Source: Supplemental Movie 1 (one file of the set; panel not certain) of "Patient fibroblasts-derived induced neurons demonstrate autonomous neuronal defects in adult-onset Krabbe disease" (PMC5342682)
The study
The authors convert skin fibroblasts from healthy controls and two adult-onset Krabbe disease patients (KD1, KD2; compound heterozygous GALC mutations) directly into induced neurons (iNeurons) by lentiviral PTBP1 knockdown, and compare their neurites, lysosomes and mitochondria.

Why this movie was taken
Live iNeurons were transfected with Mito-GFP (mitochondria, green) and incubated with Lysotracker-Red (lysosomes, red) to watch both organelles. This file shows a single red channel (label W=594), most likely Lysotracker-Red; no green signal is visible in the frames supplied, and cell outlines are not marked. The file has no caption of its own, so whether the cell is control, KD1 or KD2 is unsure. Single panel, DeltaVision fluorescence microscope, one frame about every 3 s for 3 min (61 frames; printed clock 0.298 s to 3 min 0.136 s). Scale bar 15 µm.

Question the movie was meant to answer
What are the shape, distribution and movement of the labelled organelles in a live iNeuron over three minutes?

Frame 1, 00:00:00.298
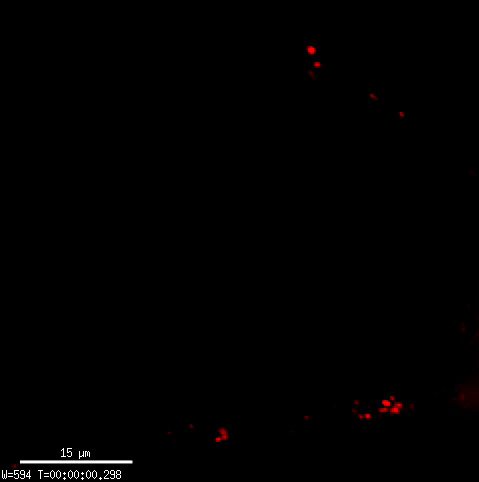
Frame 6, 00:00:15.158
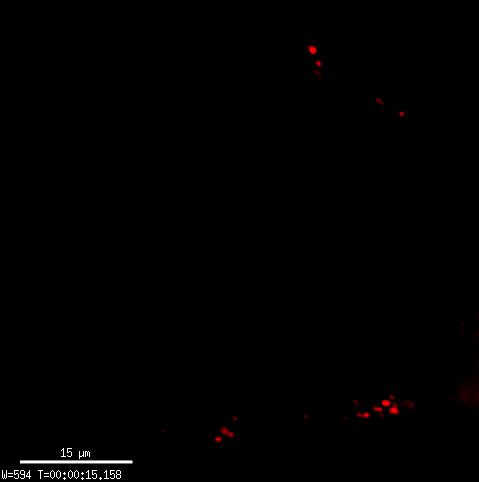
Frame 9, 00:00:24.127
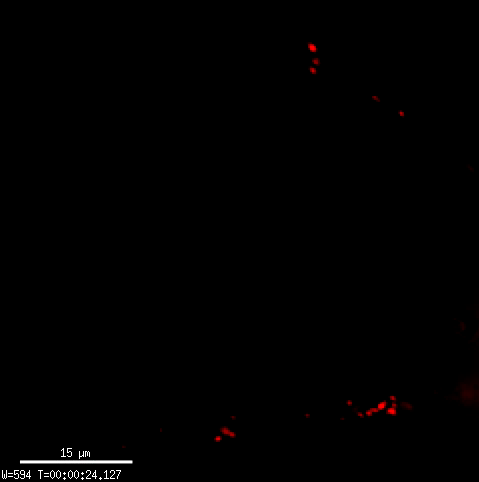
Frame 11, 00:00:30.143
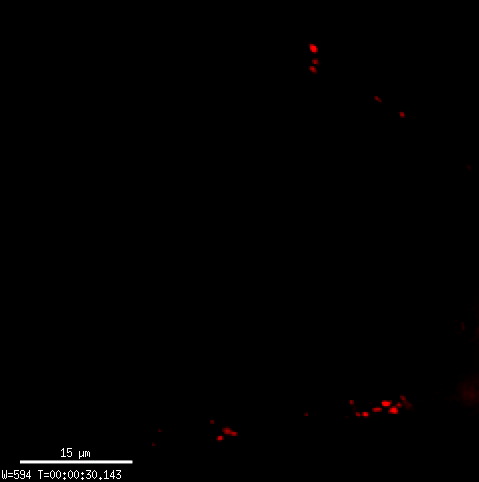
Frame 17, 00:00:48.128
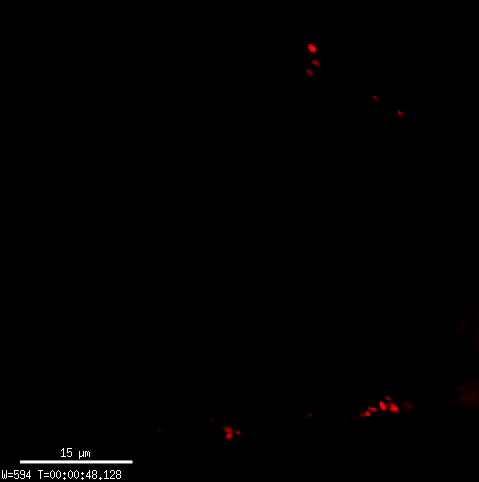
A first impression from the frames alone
One short neurite stretch is reused as a parking site by different lysosomes. Seen: a lone acidic organelle stays at this place from 0:00 to about 1:06, and the 14 µm runner was last distinct near it. The lone organelle then leaves. From about 2:18 travellers from the opposite direction stretch, stall, overlap and gather into a chain within roughly 1-2 µm of the same place, and a chain is still there at 3:00. The notes describe each stop separately and do not link them to one address. Inference: a fixed feature may stop cargo here, such as a microtubule end or crossing, ER or mitochondrial contact, or an actin patch. The companion Mito-GFP recording has a lasting patch of rounded mitochondria between the two groups, so lysosome-mitochondria contact is one specific possibility, but overlap with this site has not been shown. Chance remains possible with so few organelles.

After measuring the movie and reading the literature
Two lysosomes stop near one spot, probably chance
In one nerve-like cell from a Krabbe patient, one lysosome left a stretch of neurite and a second stopped about a micrometre from the same place over a minute later, but lysosomes paused all along this neurite and the near-match is no more than chance would often give.

The claim of a reused parking site needs lysosome pauses to gather there more than random placement gives. They do not: one reused place with two clear stoppers in one cell, p 0.35-0.51.

The main events are real. A lone lysosome sits at x 306-309 until frame 23, then leaves toward the large cluster. From frame 42 organelles run the other way out of that cluster, and one stops at x 303-305 in frames 48-54. The two stops are 0.8-1.1 µm apart after correction by mitochondria, or 1.2-1.65 µm by the blurred soma edge, so drift is as uncertain as the address.

The other links are weaker than described. The fast runner did not stop: it went past about 1 µm to the side. Of the two organelles that arrived together, one went on. The final chain spans x 313-324, and its far member is a dim organelle tracked there since frame 35. The newcomer creeps 1.3 µm by the end.

Lysosomes also pause elsewhere in this 14 µm gap, at x about 265, 324 and 339-343. A later one would stop within 0.5-1 µm of the lone site by chance with probability 0.14-0.46. A first version with broken tracks gave p about 0.09. The test recovers a planted strong site but would often miss a weak one (40% power). Neither of two other cells, one control and one KD1, shows excess reuse.

The companion files settle an open point: the site does lie in the patch of rounded mitochondria. But the parked lysosomes are no closer to bright mitochondria than random points in the neurite, the second even farther than random points within the patch, and occupancy along the neurite does not follow mitochondrial density. Being near mitochondria is expected in a neurite this full of them.

Figure 6A shows this field as KD2 and marks the mitochondrial accumulation. In the passages read, the paper measures mitochondrial speed and does not analyse lysosome stops.

Halting at actin patches, mitochondria, microtubule ends or stationary cargo is published. Seen here: two lysosomes stopping about a micrometre apart, more than a minute apart. Untested: any cause, since microtubules, actin and ER are unlabelled. Best reading: ordinary stop-and-go traffic and a coincidence that cannot be told from chance; a weak or mitochondria-linked site is unlikely but not excluded.

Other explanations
1) Mitochondrial obstruction or contact (about 12%). For: the merge s008 (red r=0.986 with the main movie, green r=0.9985 with s009) puts the site inside the densest mitochondrial patch, x about 260-330, with both stoppers beside rounded mitochondria by eye. Against: they are no closer to bright mitochondria than random points in the neurite: at threshold 180, lone 2.1 px (47% of random points as close) and B1 4.0 px (57%); at threshold 100, 67% and 83%; B1 is farther than random points within the patch (2.4 against 0.8 px; 4.0 against 2.7). Spot counts do not follow mitochondrial brightness (Spearman -0.01; in the gap 0.09, p 0.82), and GFP under the spots is below the patch median (89 and 44 against 120 and 112).
2) Fixed cytoskeletal or ER stop (microtubule end, actin patch) (about 10%). For: documented elsewhere. Against: passers-by and drifting. Cannot be tested: not labelled.
3) Travellers halted by a lysosome already there (about 5%). For: the dim organelle at x 324 is at the chain's end. Against: B1 first stopped 2.6 µm from it.
4) Drift, focus or splicing artefact (about 3%). The stops themselves are not artefacts: no repeated frames, and the merge agrees. But drift uncertainty (0.3-1.0 µm) is as large as the claimed address, and out-of-focus passages can be missed.

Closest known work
Nearest: PMC6669925 (opened): lysosomes in dendrites pause at actin patches, tested against shifted masks. Same: lysosomes halting at local sites. Differs: the feature is labelled, hippocampal neurons. Left as new here: nothing established.
PMC7873188 (opened): synaptic vesicle precursors pause at or traverse fixed microtubule-end sites in kymographs. Same: one address stops several cargoes while others pass. Differs: worm axons, another cargo, hundreds of events.
PMC6333918 (opened): Rab7a late endosomes in axons often pause on mitochondria, contacts over 2 min. Differs: retinal ganglion cell axons; no address reuse in the passages read.
PMC6823667 (opened): review citing Che 2016 and Sood 2018 (originals not opened): stationary cargo and mitochondria slow or stall other cargo.

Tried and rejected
Kymograph, spot tracking and pause calling; random-placement test with planted control and power; ten drift estimates; dwell against mitochondrial density; distance to bright mitochondria against random points; sensitivity to number of pausers and gap length. Co-movement: the lone organelle moved about 3 px in x while local mitochondria moved about 0.4 px, so it was not simply carried along. The first pause test (p about 0.09) counted split tracks as separate events. Rejected: the runner's stop, the chain as three new arrivals at one address, and my first impression that 'wedged beside mitochondria' was special.

